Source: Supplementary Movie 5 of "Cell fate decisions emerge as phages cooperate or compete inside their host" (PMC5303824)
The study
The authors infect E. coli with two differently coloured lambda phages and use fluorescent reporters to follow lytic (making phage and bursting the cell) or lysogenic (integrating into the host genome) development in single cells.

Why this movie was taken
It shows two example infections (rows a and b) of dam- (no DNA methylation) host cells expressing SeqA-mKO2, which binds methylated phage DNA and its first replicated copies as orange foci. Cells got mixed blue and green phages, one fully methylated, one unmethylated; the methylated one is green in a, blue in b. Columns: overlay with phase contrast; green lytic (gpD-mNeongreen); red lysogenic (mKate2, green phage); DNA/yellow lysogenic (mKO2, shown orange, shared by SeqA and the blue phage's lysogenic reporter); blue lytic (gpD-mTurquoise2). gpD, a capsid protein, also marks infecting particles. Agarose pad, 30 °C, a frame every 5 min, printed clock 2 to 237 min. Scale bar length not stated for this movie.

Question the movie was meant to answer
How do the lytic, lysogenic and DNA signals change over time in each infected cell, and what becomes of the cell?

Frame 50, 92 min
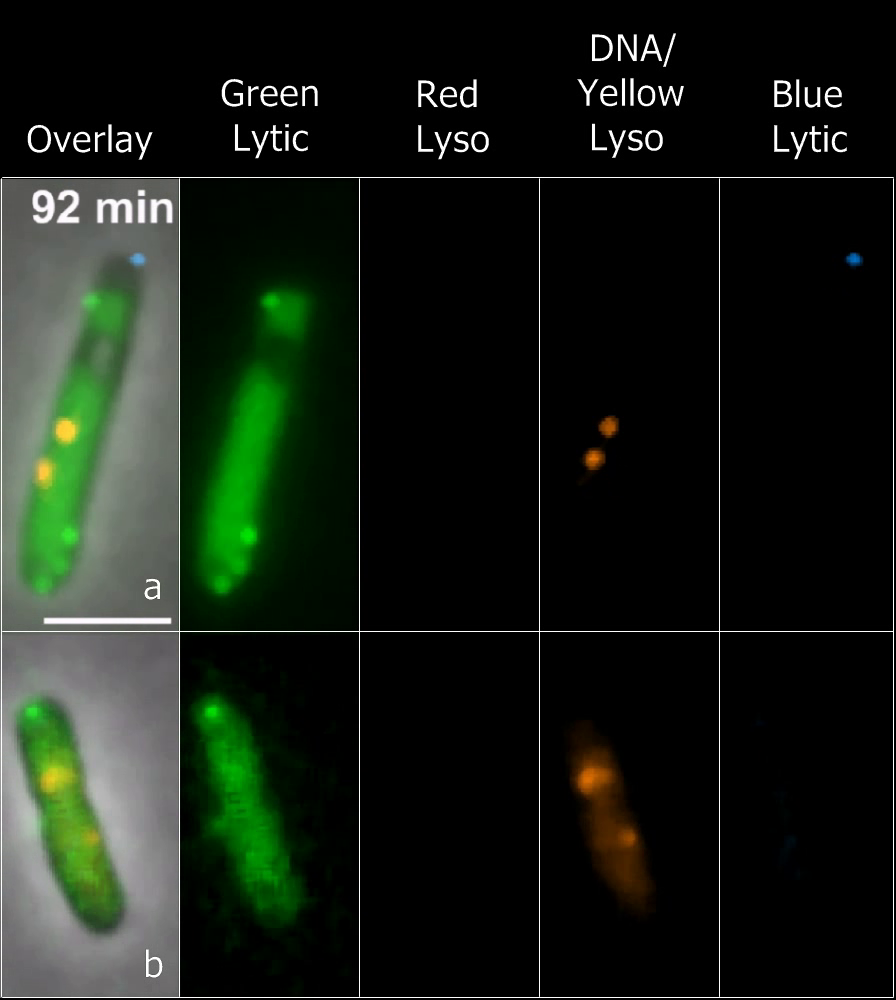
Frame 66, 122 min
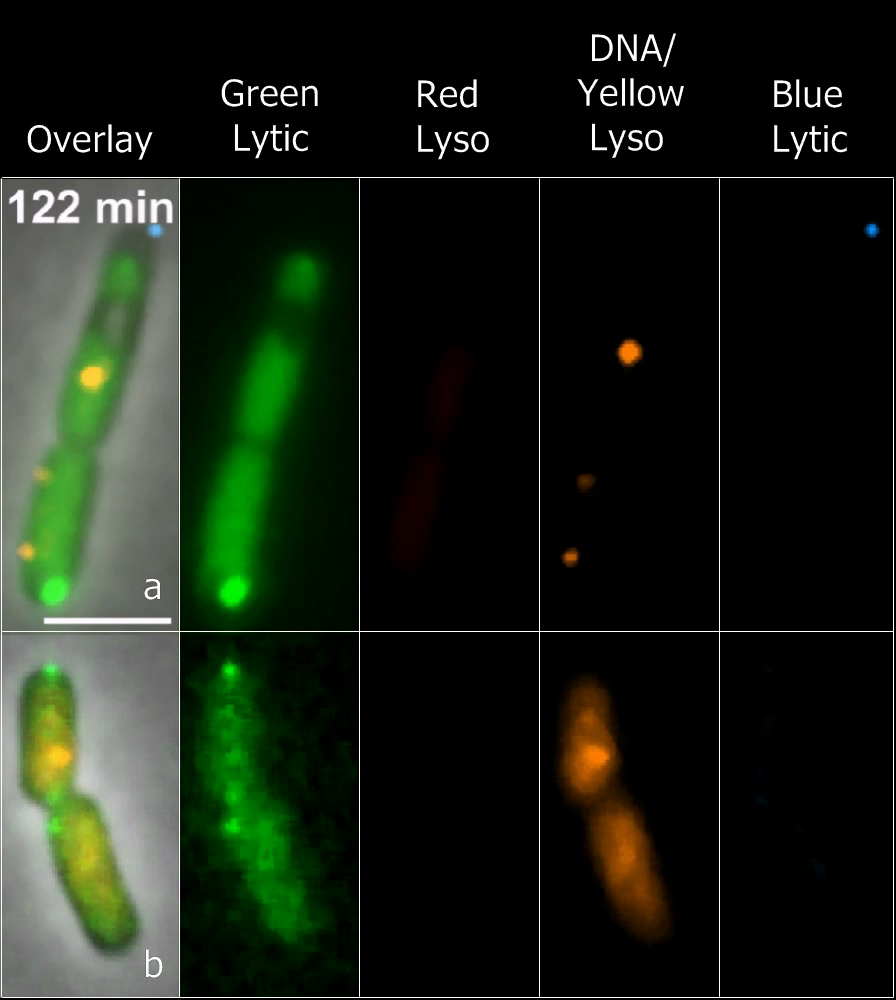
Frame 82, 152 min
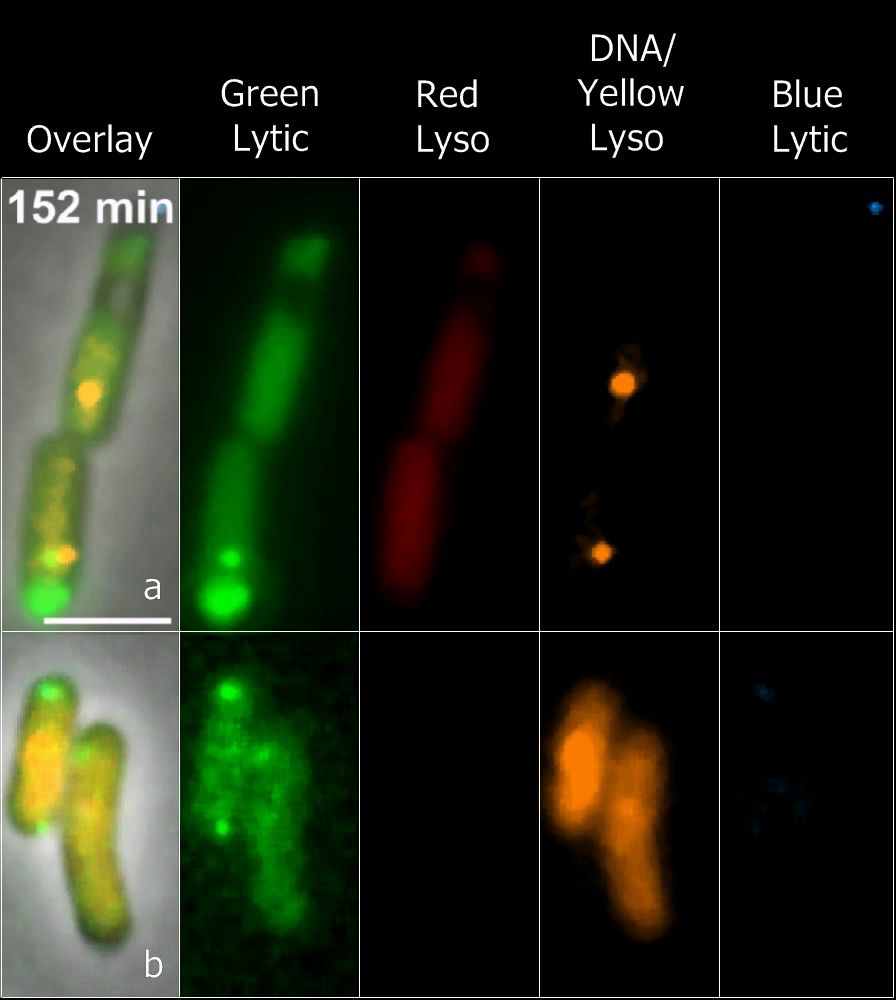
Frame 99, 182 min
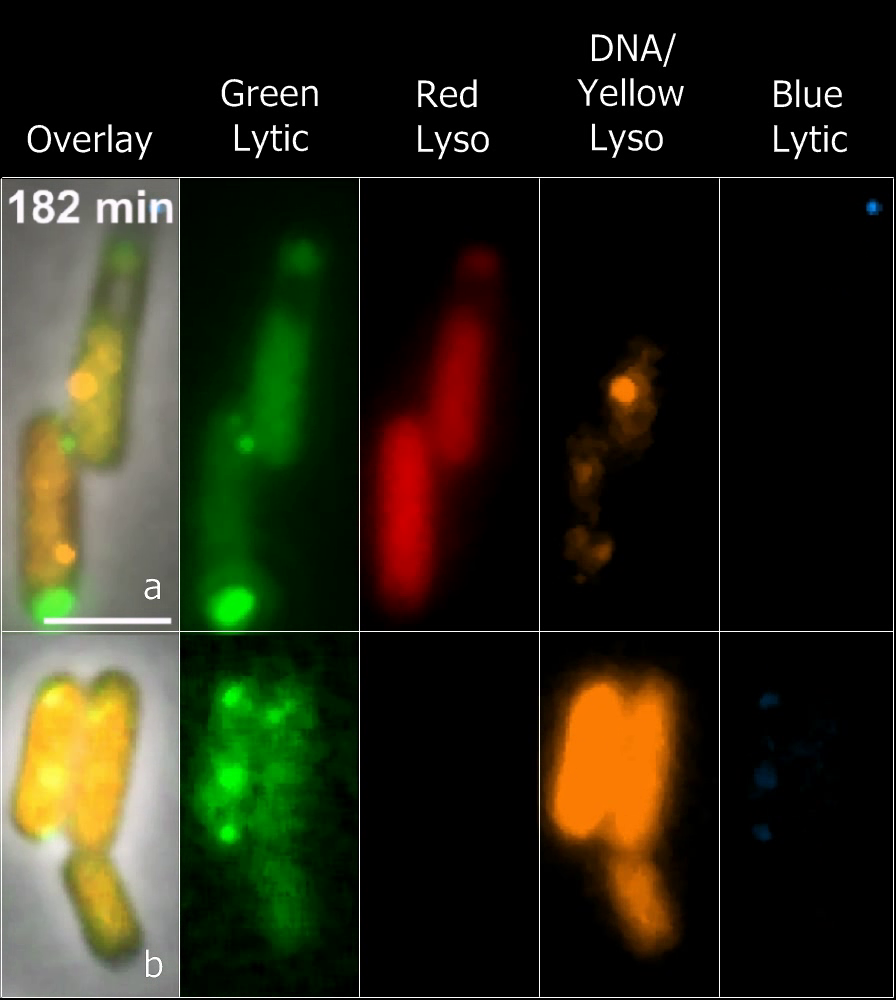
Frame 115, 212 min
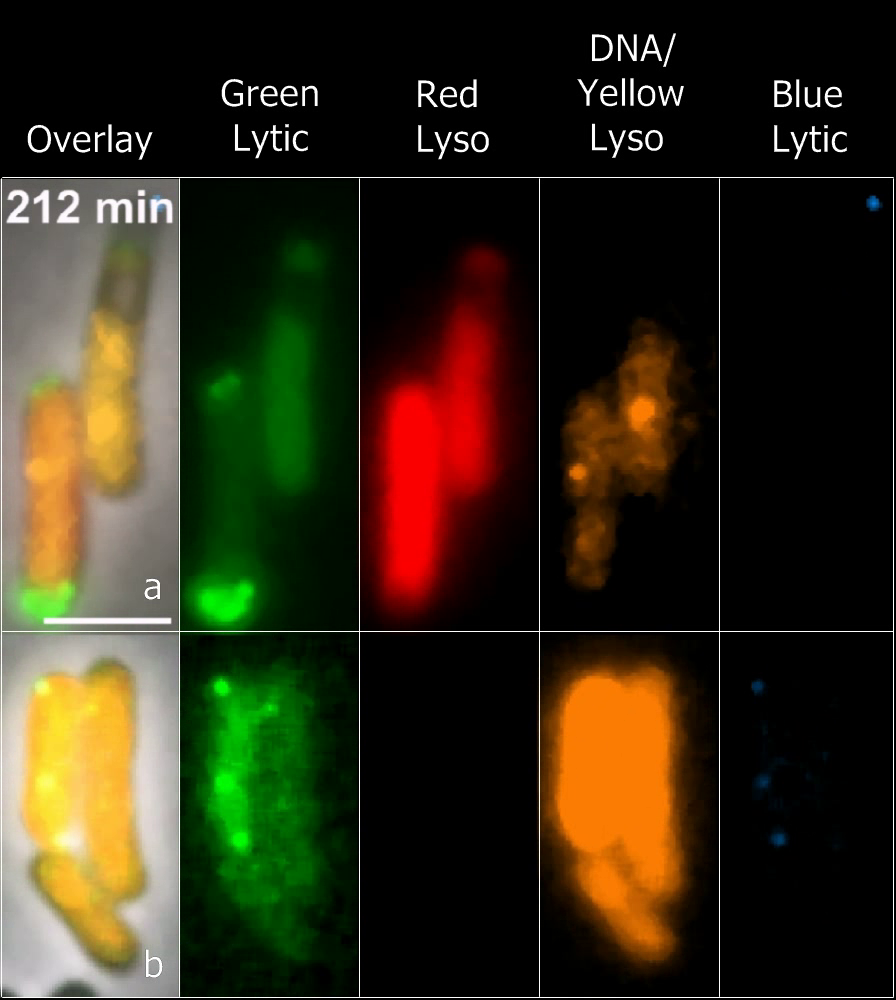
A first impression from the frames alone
A SeqA-marked DNA focus lies on or beside a small gpD focus at the edge of the polar gpD body. Frames: at about 152, 162 and 172 min the daughter's SeqA focus and a gpD spot or lobe lie at nearly the same height and close to the same lateral position. The brighter SeqA focus in the sister gives no gpD spot, which argues against simple spectral leakage. Inference: some gpD may be assembling on, or trapped with, methylated phage DNA. This favours capsid-DNA clusters over a plain protein aggregate, though both may simply be pushed to the nucleoid-free pole. It occurs after mKate2 is on, when late genes should be repressed.

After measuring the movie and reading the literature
Phage DNA spot beside capsid-protein clump: likely chance
In one dividing bacterium that survived phage infection, a labelled phage-DNA spot was often near a clump of phage capsid protein at the cell end, but over the whole movie it was no closer than expected for two objects sharing that small space.

What cannot be tested comes first. There is one daughter cell of this kind, no raw z-stack and no packaging mutant, so whether capsids assemble on the DNA is untested.

Cell a makes capsid protein, then turns on the lysogenic reporter and divides. One daughter keeps a gpD body at the old pole. The claim was that a SeqA-marked phage DNA focus lies on or beside a small gpD focus there.

That is seen in 3 of the 5 distinct time points: 0.16, 0.33 and 0.30 um at 152, 162 and 172 min, side by side rather than coincident. In the other two the DNA column has no strong focus, while the overlay has one at 0.20 or 0.82 um. The two displays disagree by up to 0.43 um, so contact cannot be judged.

Leakage is an unlikely cause. The sister's brighter focus gives no green spot, and bright gpD usually gives no orange, although the authors measured about 6% crosstalk.

If DNA and gpD are linked, they should be closer at the same time than at mismatched times. Over 12 polar time points they are not (0.41 vs 0.42 um, p=0.40), nor in 18 overlay positions (p=0.16). Against random polar positions the mean rank is exactly chance, 0.50. This test would find a link within 0.1 um always and within 0.2 um in 85% of simulations, but a 0.3 um link in only 43%. The three window points alone have no power.

Some results go the other way. The window points rank 0.34 on average, and 192 min is very close, 0.07 um. In Supplementary Movie 3, 1 of 5 lytic cells shows closeness (cell d), probably with leakage. In row b, 0 of 1 cells shows pairing up to 147 min (p=0.90), but ranks drop to 0.32 and 0.19 later, when diffuse mKO2 saturates the display.

The source paper shows this cell in Fig. 6d: at 120 min no clear DNA focus beside the polar gpD, at 240 min the focus away from it. It speculates that gpD foci are assembly centres. The nearest paper, PMC7393140, already reports gpD foci forming in phage DNA clusters in lytic cells. Only the lysogenic setting would be new, and it is not supported.

My reading, about 75%, is two objects sharing a pole, which fits the known confinement of aggregates to nucleoid-free poles. A loose or brief link in this cell remains possible.

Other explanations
1. gpD assembling on, or trapped with, methylated phage DNA, about 14%. For: gpD foci form preferentially in phage DNA clusters in lytic cells (PMC7393140); 0.16 um at 152 min and 0.07 um at 192 min. Against: no pairing in 12 or 18 polar points; SeqA marks only parental-strand copies; the sister's brighter focus has no gpD spot. Untested: any link to packaging.
2. Plane or timing offset as the main cause of apparent contact, about 6%. For: overlay and column disagree by up to 0.43 um. Against: it does not explain why both objects are polar.
3. Green leakage into the DNA channel, about 4%. For: about 6% crosstalk measured, and the authors say green foci make crosstalk foci. Against: bright gpD without a DNA focus gives almost no orange here.
4. mKO2 leaking into green, about 1%. For: 0-8 grey levels at the sister focus. Against: no spot there.

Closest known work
Nearest: PMC7393140 (passages opened). Same reporters (dam- SeqA-mKO2, gpD-mNeongreen) plus TetR; gpD foci preferentially form within replicated phage DNA clusters. Differs: lytic cells, bulk replicated DNA. What would be left as new is only the same association in a cell dividing as a lysogen, and that is not supported here.
PMC5303824 (source, opened): same cell in Fig. 6d; gpD foci speculated to be assembly centres; no distance found.
PMC5300877 (passages opened): SeqA-YFP phage DNA against attB; warns that brief colocalisation may be random collision or an imaging artefact.
PMC3636022 (passages opened): aggregates confined to nucleoid-free poles; no phage.

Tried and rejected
First mask caught the sister's focus; its ranks are replaced by a check. Leakage tested both ways. Three-point window pairing test dropped as evidence: zero power.
Movie 3 mean ranks (0.5 = chance): a 0.62 (n=26 spots), b 0.59 (9), c 0.44 (31), d 0.36 (21), e 0.63 (6); fraction under 0.15 um: a 0.04, b 0, c 0.16, d 0.43, e 0. Of the two same-phage cells, d is close and a is not. In c and d, orange overlies bright gpD late, consistent with leakage.
Row b: mean rank 0.28 over 124 spots, split as 0.43 to 147 min (35 spots), 0.32 from 152 to 182 (22), 0.19 from 187 (67); late values are confounded by diffuse mKO2.
Supplementary Movies 1, 2 and 4 were not opened: by their descriptions they carry no DNA column. Successive time points are not independent.

